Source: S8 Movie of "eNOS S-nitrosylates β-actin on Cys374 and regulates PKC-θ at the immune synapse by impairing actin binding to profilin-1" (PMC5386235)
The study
The authors use human T cells meeting antigen-presenting cells to ask whether nitric oxide, made by the enzyme eNOS, acts on the actin cytoskeleton and on signalling proteins at the contact between the two cells (the immune synapse). Nitric oxide can modify cysteines in actin, so they compare normal actin with versions in which chosen cysteines are replaced by serine.

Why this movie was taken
It is one of a set comparing actin versions. A CH7C17 Jurkat T cell stably expresses mCherry-β-actin 3C (Cys257, 272 and 285 changed to serine, Cys374 left intact), shown in red. Raji B cells, pulsed with the superantigen SEB, serve as antigen-presenting cells and carry no red label. Live confocal imaging, 63x objective, 37°C. Panels left to right: merge, bright field, red fluorescence. The printed clock runs from -340 s to 600 s; what zero marks is not stated. The caption gives 15 s between frames, but the clock and frame count suggest about 20 s. No scale bar seen in the frames supplied.

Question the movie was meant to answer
Where is this mutant actin in the T cell, and does its arrangement change over time when the cell meets an antigen-presenting cell?

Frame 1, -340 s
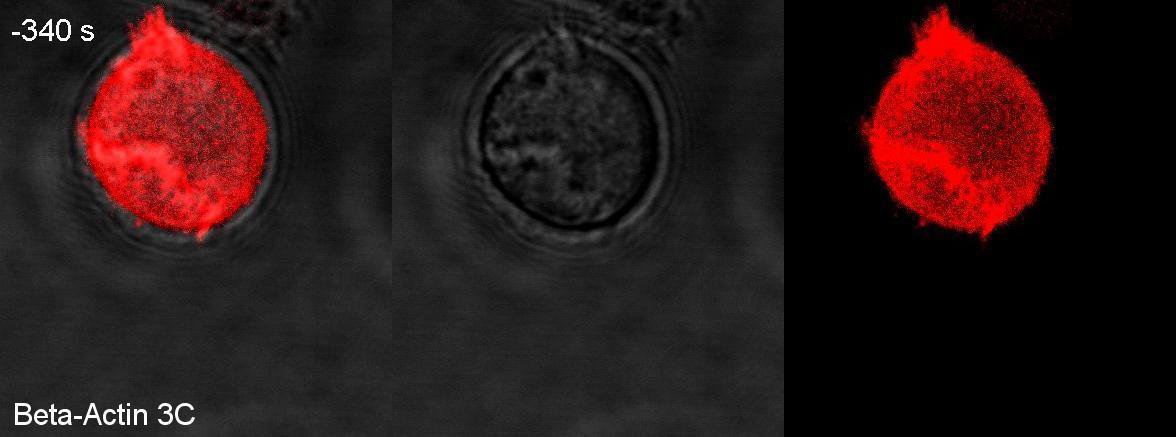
A T cell scans other cells with thin, actin-built protrusions. When its receptor is engaged, here by SEB bridging MHC class II on a Raji cell to the T cell receptor, it normally polymerises actin at the contact, spreads, and then clears actin from the centre into a peripheral ring, with inward flow carrying receptor clusters. Nitric oxide from eNOS could tune this by modifying actin cysteines. The 3C actin lacks three of these but keeps Cys374, near the C-terminus, where a bulky label weakens profilin binding (PMC7677365). The movie tests whether this actin still redistributes on contact; endogenous actin is probably present too.

At this point the T cell looks unspread, with a nearly round outline and no established synapse. mCherry-actin 3C fills the cytoplasm and reaches a ruffled, pointed protrusion at one end and small spikes elsewhere, so the mutant at least enters actin-rich structures. A bright band crosses one side of the body where bright field shows a fold, so it is probably a surface ruffle; the smoother, dimmer remainder may be cytoplasm over the nucleus. The signal reports total actin, monomer plus filament. It saturates only in the brightest folds, yet no continuous cortical rim stands out, perhaps because the large soluble pool masks it. A granular, almost unlabelled body lies near the protrusion; it could be a Raji cell, but neither its identity nor a productive contact is clear yet.

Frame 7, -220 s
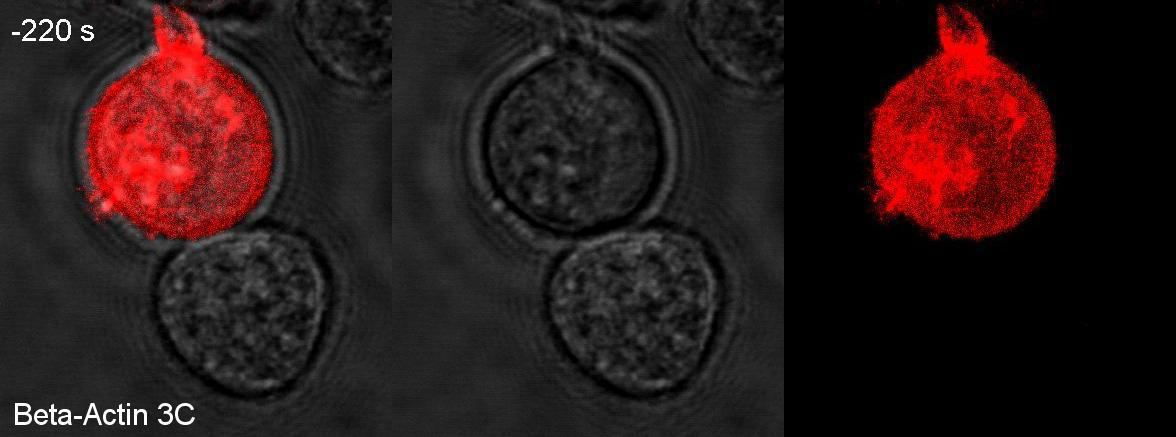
The T cell keeps probing by rapid actin turnover, and near the end an unlabelled granular cell, probably a Raji cell, reaches it. Spikes carrying actin 3C form and vanish within one or two 20 s frames, as expected of cycling polymerisation and disassembly, so the mutant joins or follows dynamic structures. The protrusion facing the first granular body persists but keeps changing shape, from pointed to forked.

The new cell crosses much of its own width in 20 s, too fast for ordinary crawling, so it was probably carried by fluid. It now abuts the T cell where spikes had already disappeared before it arrived. No actin enrichment, spreading or flattening appears there yet; touch is at most about 20 s old, and productive engagement is unproven.

The bright band on the cell body reshapes into arcs and streaks from one frame to the next, far faster than a nucleus would move, which supports reading it as surface ruffles or folds.

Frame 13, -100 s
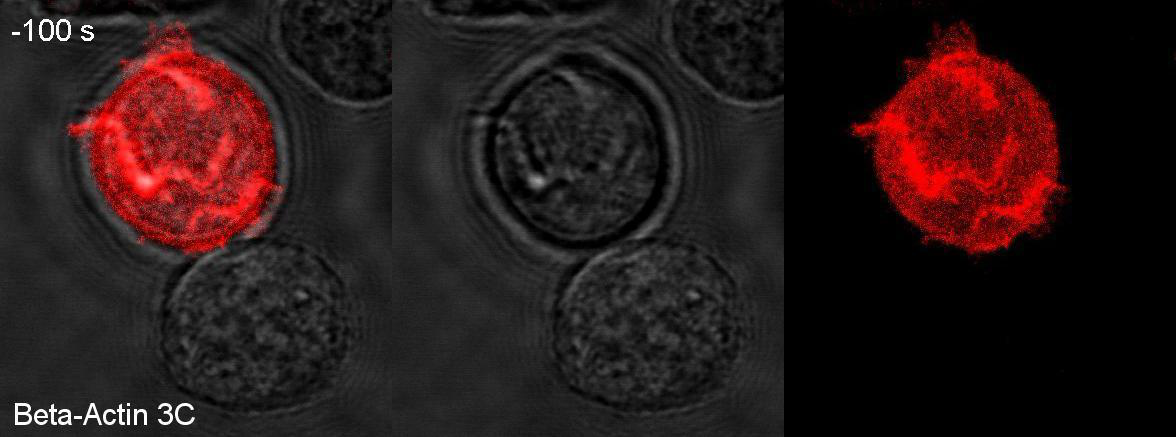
The T cell now ruffles over its whole surface instead of keeping actin at the Raji contact. From about -160 s, actin 3C gathers into long, winding ridges across the cell body. Bright field shows folds in the same places, which supports surface ruffles, although a fold also brightens by stacking cytoplasm, and a focus shift may help reveal it. One ridge bends and breaks up over about 60 s, outlasting most spikes. Branched, Arp2/3-built actin probably drives this, so the mutant appears to join or follow such networks.

The older protrusion broadens into a fan by -160 s, then shrinks to a low ruffle, perhaps releasing subunits for use elsewhere.

The Raji cell rounds up but stays touching, and twice the T cell answers it with a brief focus of actin. A small bright spot sits exactly on the contact at -200 s, within about 20 s of first touch, and is gone by -180 s; a broader protrusion reaches the Raji surface at -120 s and is gone by -100 s, when a ruffle stands beside the contact. After about two minutes the contact remains narrow, with no lasting enrichment. The T cell therefore detects or at least mechanically responds to its partner early without committing. Early receptor signalling could also provoke the ruffling, but these frames cannot separate the two.

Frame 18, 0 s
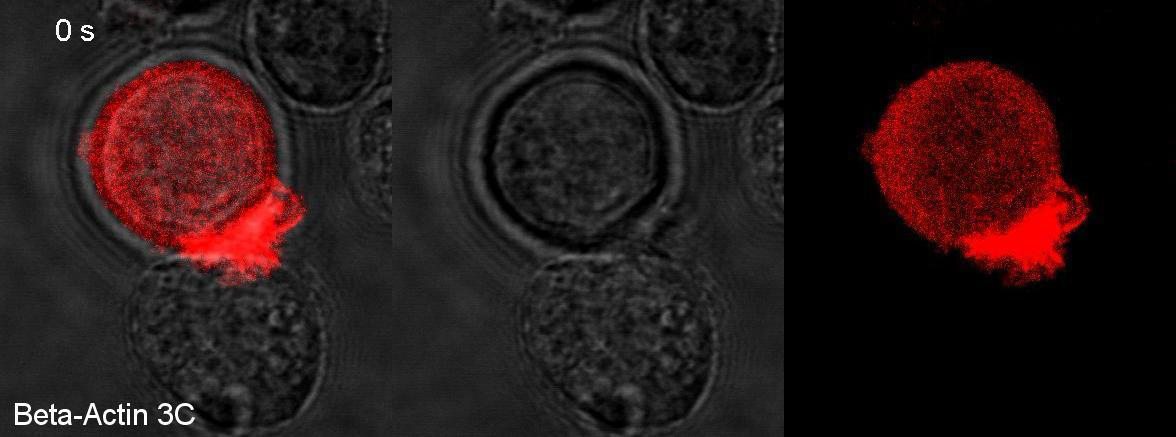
The T cell now polarises its actin toward the Raji cell, probably the start of a synapse. Until -60 s it still ruffles and extends spikes away from the contact. At -40 s one spike has spread into a fan leaning toward the Raji cell, beside a small actin 3C focus at the contact edge. This focus brightens by -20 s, and by 0 s a dense, ragged sheet has spread across the contact and over the Raji surface.

Such a switch, about three minutes after first touch, fits receptor signalling through Vav, WAVE and Arp2/3, though no signal is measured here. Meanwhile the opposite protrusion and surface ridges disappear and the body dims, suggesting that actin is redistributed from a shared pool; a focus shift could contribute. The Raji cell also changes shape.

The mutant therefore accumulates at the contact despite lacking three cysteines, perhaps copolymerised with endogenous actin. Saturated signal hides any central clearing. Zero probably marks this onset.

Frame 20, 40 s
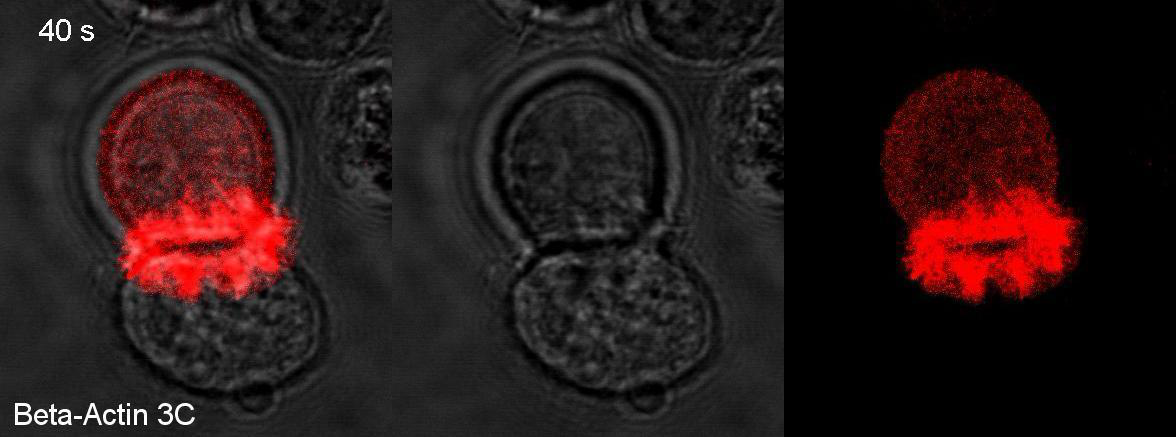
The T cell spreads rapidly over the Raji cell, turning a one-sided attachment into a broad synapse. By 20 s the actin 3C sheet, previously on one side of the contact, spans most of it; by 40 s it is about as wide as the T cell. Ragged lobes reach over the Raji surface and shorter spikes point back along the T cell. Arp2/3-driven lamellae probably push this edge outward, while adhesion through LFA-1 and ICAM-1 could hold the membranes together. The T cell flattens against its partner, and the Raji cell becomes shorter and broader.

At 40 s a narrow actin-poor slit opens within the dense signal, along the bright-field interface. It could be early central clearing seen obliquely, or unlabelled space between the T cell's front and lamellae draped over the Raji cell; one frame cannot decide.

The cell body keeps dimming as the synapse fills, supporting recruitment from a shared pool, although bleaching or focus may contribute. Losing three cysteines therefore does not prevent rapid recruitment of this actin.

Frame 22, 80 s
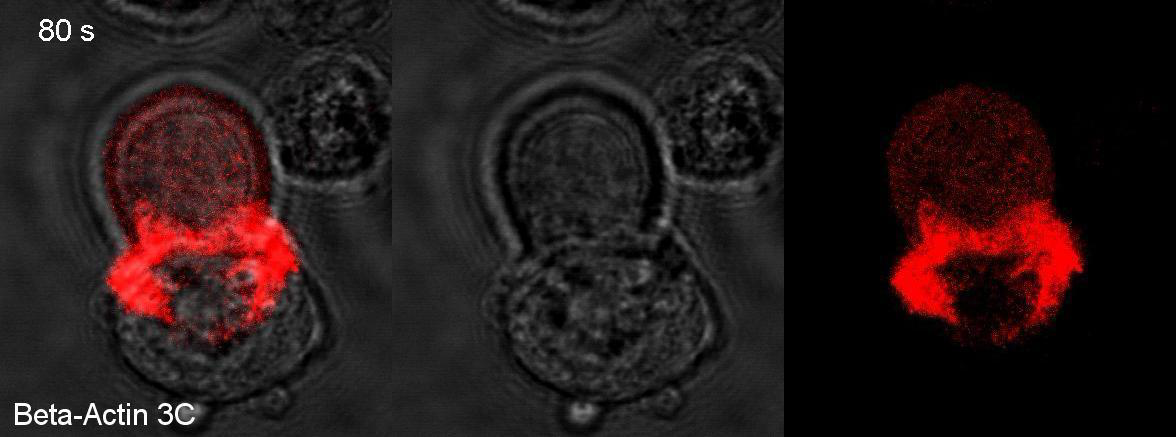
The T cell now turns its broad actin sheet into an open ring, with lobes embracing the Raji cell. By 60 s the slit has widened and the middle of the far edge has thinned to a faint patch, while dense actin 3C lobes remain on both sides. By 80 s these lobes reach further along the Raji cell, and a faint far rim nearly closes the ring.

Actin probably keeps assembling at the edge while filaments in the middle disassemble or are no longer replaced, as in central clearing at other T cell synapses, where peripheral assembly accompanies central depletion (PMC6608937). However, the hole is darker than the T cell body and shows granular Raji texture, so part of it may be the Raji cell held between lamellae. A band along the T cell front persists, thinner than the lobes, so clearing is at most partial.

The T cell's rear loses about another third of its signal and shifts toward its partner, so recruitment or polarisation of actin is still under way. The Raji cell carries small blebs on its free surface, perhaps because the spreading T cell squeezes it. Another unlabelled cell comes up against the T cell's side without drawing actin there, so polarity holds. The three cysteines are not required for this rearrangement, at least alongside any endogenous actin.

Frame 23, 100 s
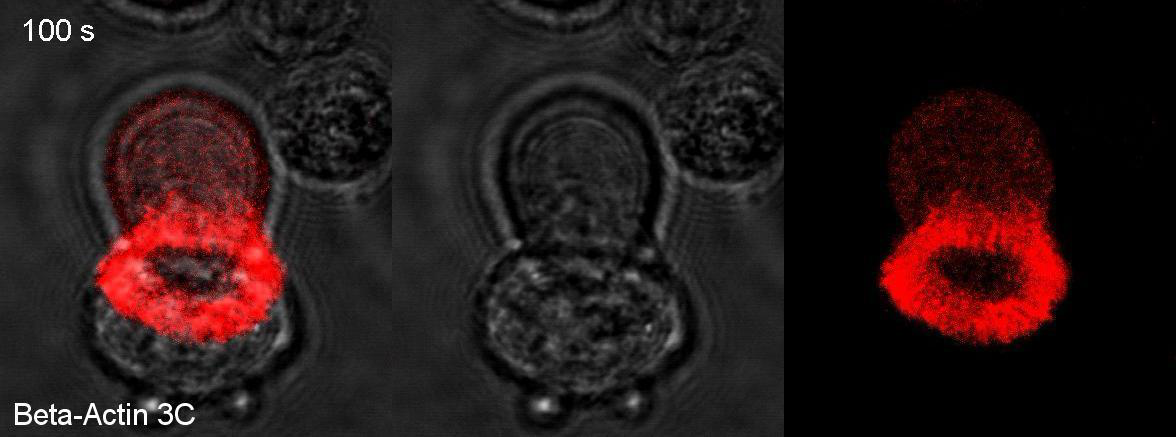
The T cell now shows a closed actin ring, the peripheral band typical of a mature synapse. In 20 s the faint far rim over the Raji cell fills with dense actin 3C, so the two side lobes merge into a continuous oval. Its outer edge barely advances there, so this is filling in rather than further spreading. Fast Arp2/3-driven assembly could contribute, but total signal in this plane rises by about a fifth while the T cell body gives up almost none. Much of the added actin must therefore have come from outside the section, most simply because the contact tilted into the focal plane and exposed a rim that already existed.

The oval fits a round ring seen obliquely, which strengthens the case for central clearing, but a collar around a bulging Raji cell would look similar. Short streaks radiate from the band, some back over the T cell's base, suggesting ruffles or filament bundles. In other T cell synapses actin assembles at the periphery and flows inward (PMC12185546), so a ring like this is normally held open by disassembly or reduced assembly at its centre.

The cell body stays dim, so actin 3C remains committed to the synapse.

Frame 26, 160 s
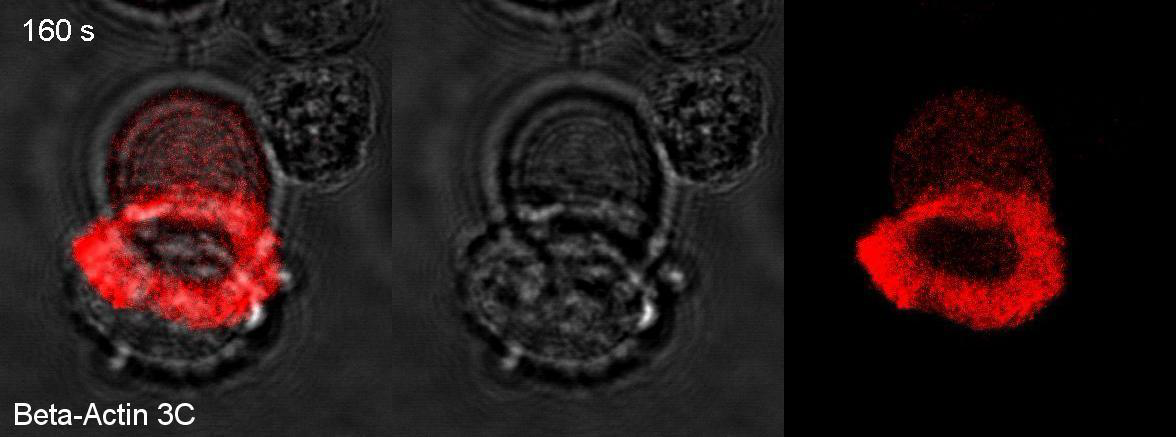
The T cell has stopped spreading and now maintains and remodels its actin ring. The far rim over the Raji cell no longer advances; by 160 s its middle has drawn back by about a tenth of the T cell's width, roughly in step with the Raji cell's far edge. The actin-poor centre stays open and by 160 s is about half as large again and cleaner. A ring that persists while its outline changes probably reflects continued actin assembly at the edge, balanced by inward flow and disassembly, though turnover is not measured here.

The ring also becomes lopsided. From 120 s actin 3C concentrates in a blunt lobe on one flank, which is still pushing outward at 160 s, while the rest of the band becomes less dense. The Raji cell bulges the same way, mostly by 120 to 140 s, and may have carried the lobe at first; the lobe's advance after that, when the bulge has stopped growing, points to local Arp2/3-driven protrusion. The streaks over the T cell's base give way to a smoother edge, suggesting that ruffling subsides there.

Raji texture still fills the hole, so a collar around a bulging partner remains possible. The T cell body stays dim, so the mutant actin remains polarised.

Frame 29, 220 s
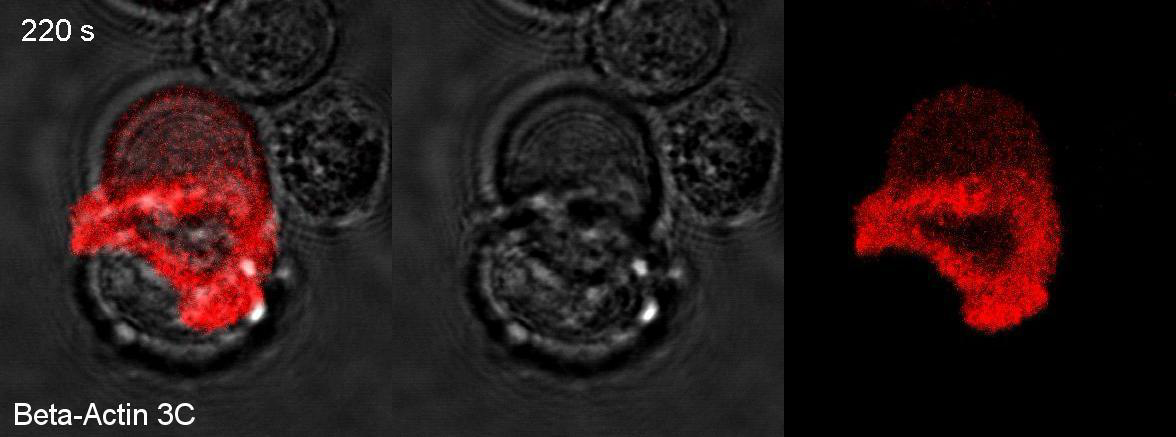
The T cell now pulls back part of its synapse edge, so the ring changes from an oval to a lopsided, notched band. A notch appears in the far rim by 180 s, then deepens until much of the Raji cell on that side is uncovered. Two actin 3C lobes flanking it remain; one keeps its reach over the Raji cell while becoming narrower and denser. A concave edge between persistent lobes suggests myosin II tension between adhesive anchor points, with local actin disassembly, though neither is measured.

The actin-poor centre persists but narrows as the retracting rim moves toward the T cell, while the band along the T cell's base becomes patchy. The Raji cell becomes rounder and loses its side bulge, yet the lobe there still projects, which weakens the idea that the bulge alone was stretching it. Detachment of the rim could also have let the Raji cell relax.

The T cell body stays much dimmer than the synapse, so polarity survives this remodelling. The mutant therefore takes part in retraction as well as spreading.

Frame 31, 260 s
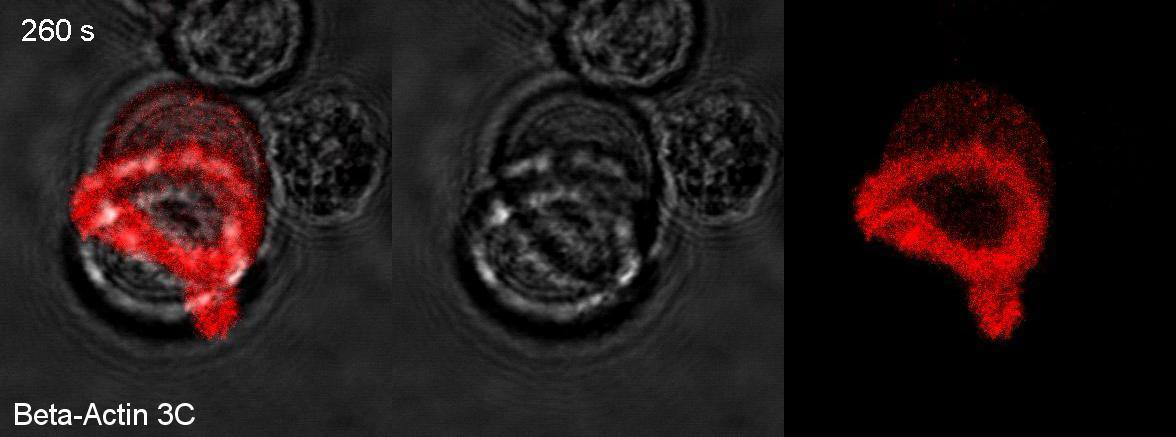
The T cell stops retracting its far edge and consolidates the synapse into a cleaner, continuous ring, while the Raji cell moves in over it. By 240 s actin 3C thickens along the notched rim, mainly on its inner side, and by 260 s the edge between the two lobes is nearly straight. This edge hardly re-advances over the Raji cell, so the notch is strengthened rather than refilled. Renewed Arp2/3-driven assembly probably thickens it, although the fold now seen within one lobe could also come from membrane swinging inward.

The largest movement belongs to the partner: the Raji cell's far edge travels toward the T cell by about a sixth of the T cell's unspread diameter, so less of it is left uncovered. Inward pulling or rolling of the pair could both do this. The other lobe narrows over 40 s from a broad pad to a stalk. Its tip stays almost in place while the Raji outline withdraws beneath it, so it ends up projecting slightly past that outline; withdrawal of its flanks around a still-anchored tip fits better than new spreading.

The actin-poor centre widens again, and the patchy band along the T cell's base becomes a smooth arc set further back toward its body. Bright field shows Raji-like granules filling the centre up to that arc, which favours a collar around a partner pressing into the T cell, with central clearing still possible. The dim body shows that polarity holds.

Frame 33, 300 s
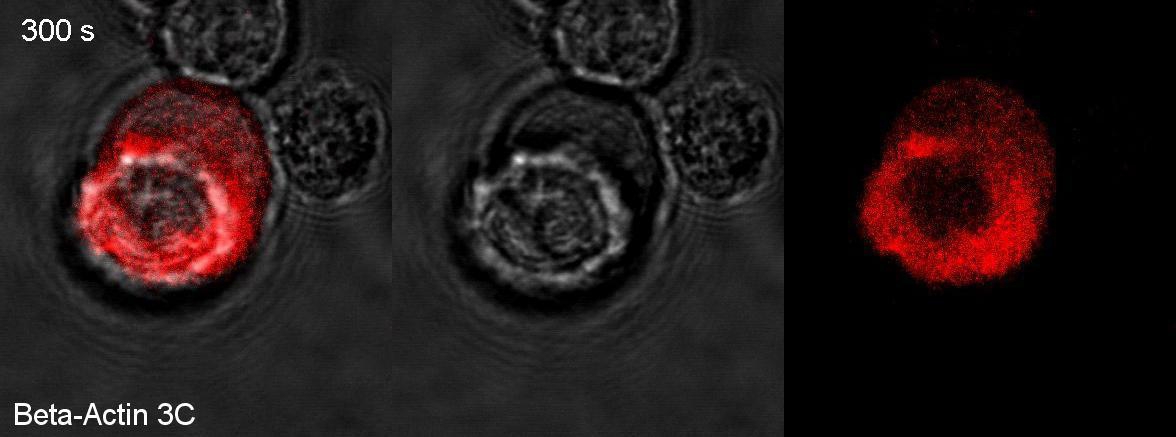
The T cell's synapse draws into a compact collar that now encloses most of the Raji cell. By 280 s the stalk-like lobe shortens while actin 3C thickens and advances along the formerly retracted rim; by 300 s the stalk is gone and the rim reaches almost to the Raji cell's far edge. The Raji cell also rounds up, and its far edge moves toward the T cell further than most of the rim advances, so coverage grows partly through lamellar extension and more through movement of the partner. Arp2/3-driven assembly with myosin II contraction could extend the rim and pull the partner in, but the pair may equally be rolling so that the Raji cell comes to lie above or below the T cell; neither force nor depth is measured.

Bright field now shows a round, granular Raji cell set into the T cell, with the actin-poor hole inside its outline. This favours a collar around the partner over central clearing alone.

The band along the T cell's base breaks up, leaving one flank patch, while the body brightens and the ring becomes more diffuse. Actin 3C polarity is therefore beginning to weaken, perhaps as filaments disassemble and subunits return to the cytoplasm, although rolling or a focus shift could contribute.

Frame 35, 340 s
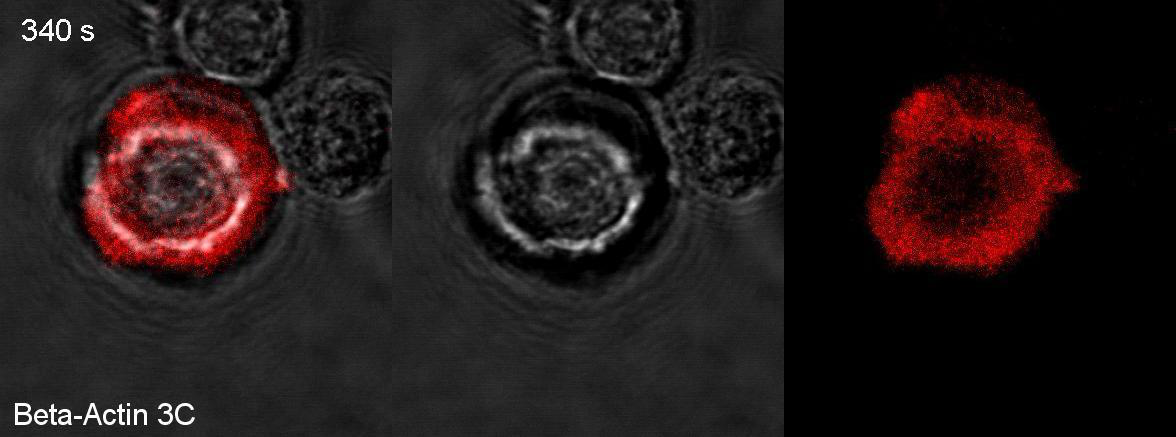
The T cell now surrounds the Raji cell on all sides in this plane, and the pair becomes compact and nearly round. By 320 s actin 3C extends past the bright Raji outline on the far side, and by 340 s it forms a broad, more even collar, with the T cell body reduced to a crescent. The far actin edge does not advance during this; it draws back slightly, while the Raji outline moves about twice as far toward the T cell body. The apparent enclosure therefore comes from the partner's movement rather than from new lamellar spreading. The conjugate is probably rolling until the partner lies above or below the T cell, with inward pulling as the alternative.

The flank patch at the T cell's base becomes a broad lobe reaching toward its rear by 320 s and still stands, less dense, at 340 s, which suggests a ruffle. On the opposite flank, a small actin-bearing spike appears and lengthens to touch the neighbouring unlabelled cell, so the T cell still probes elsewhere.

The collar is now only about one and a half times as bright as the T cell's rear, compared with more than threefold at 300 s. Looser polarity could explain this, but so could a collar rolled over the body in this view. The mutant still supplies new protrusions.

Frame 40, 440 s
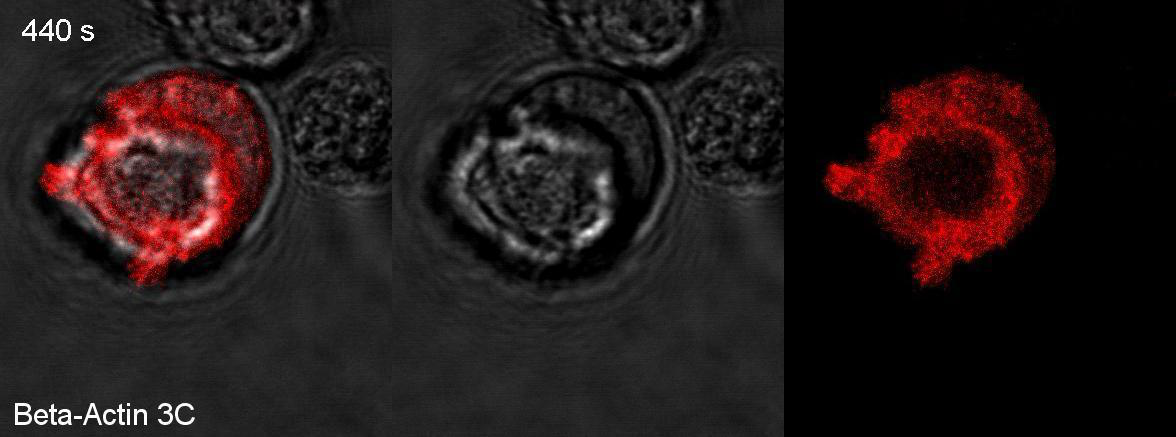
The T cell replaces its even collar with a sharper actin band and separate protrusions, without committing to a second partner. Its spike against the neighbouring cell swells into an actin 3C knob by 360 s but is almost gone by 380 s, so this looks like brief probing. Another small protrusion, near both neighbours, appears at 400 s and is lost by 440 s.

From 400 s the collar thins on the Raji cell's far side while more of the T cell body comes into view. The conjugate probably tilts back, which supports rolling as part of the earlier apparent engulfment. New actin growth also contributes: a blunt lobe forms on the far rim by 400 s and later narrows, and a knob extends from one flank by 440 s. Between them the edge draws inward, uncovering Raji outline, as if contracting between adhesive points.

By 440 s a distinct band borders the actin-poor Raji region and part of the T cell body dims. Polarity therefore partly recovers, suggesting that its earlier loosening was reversible or partly due to viewing angle.

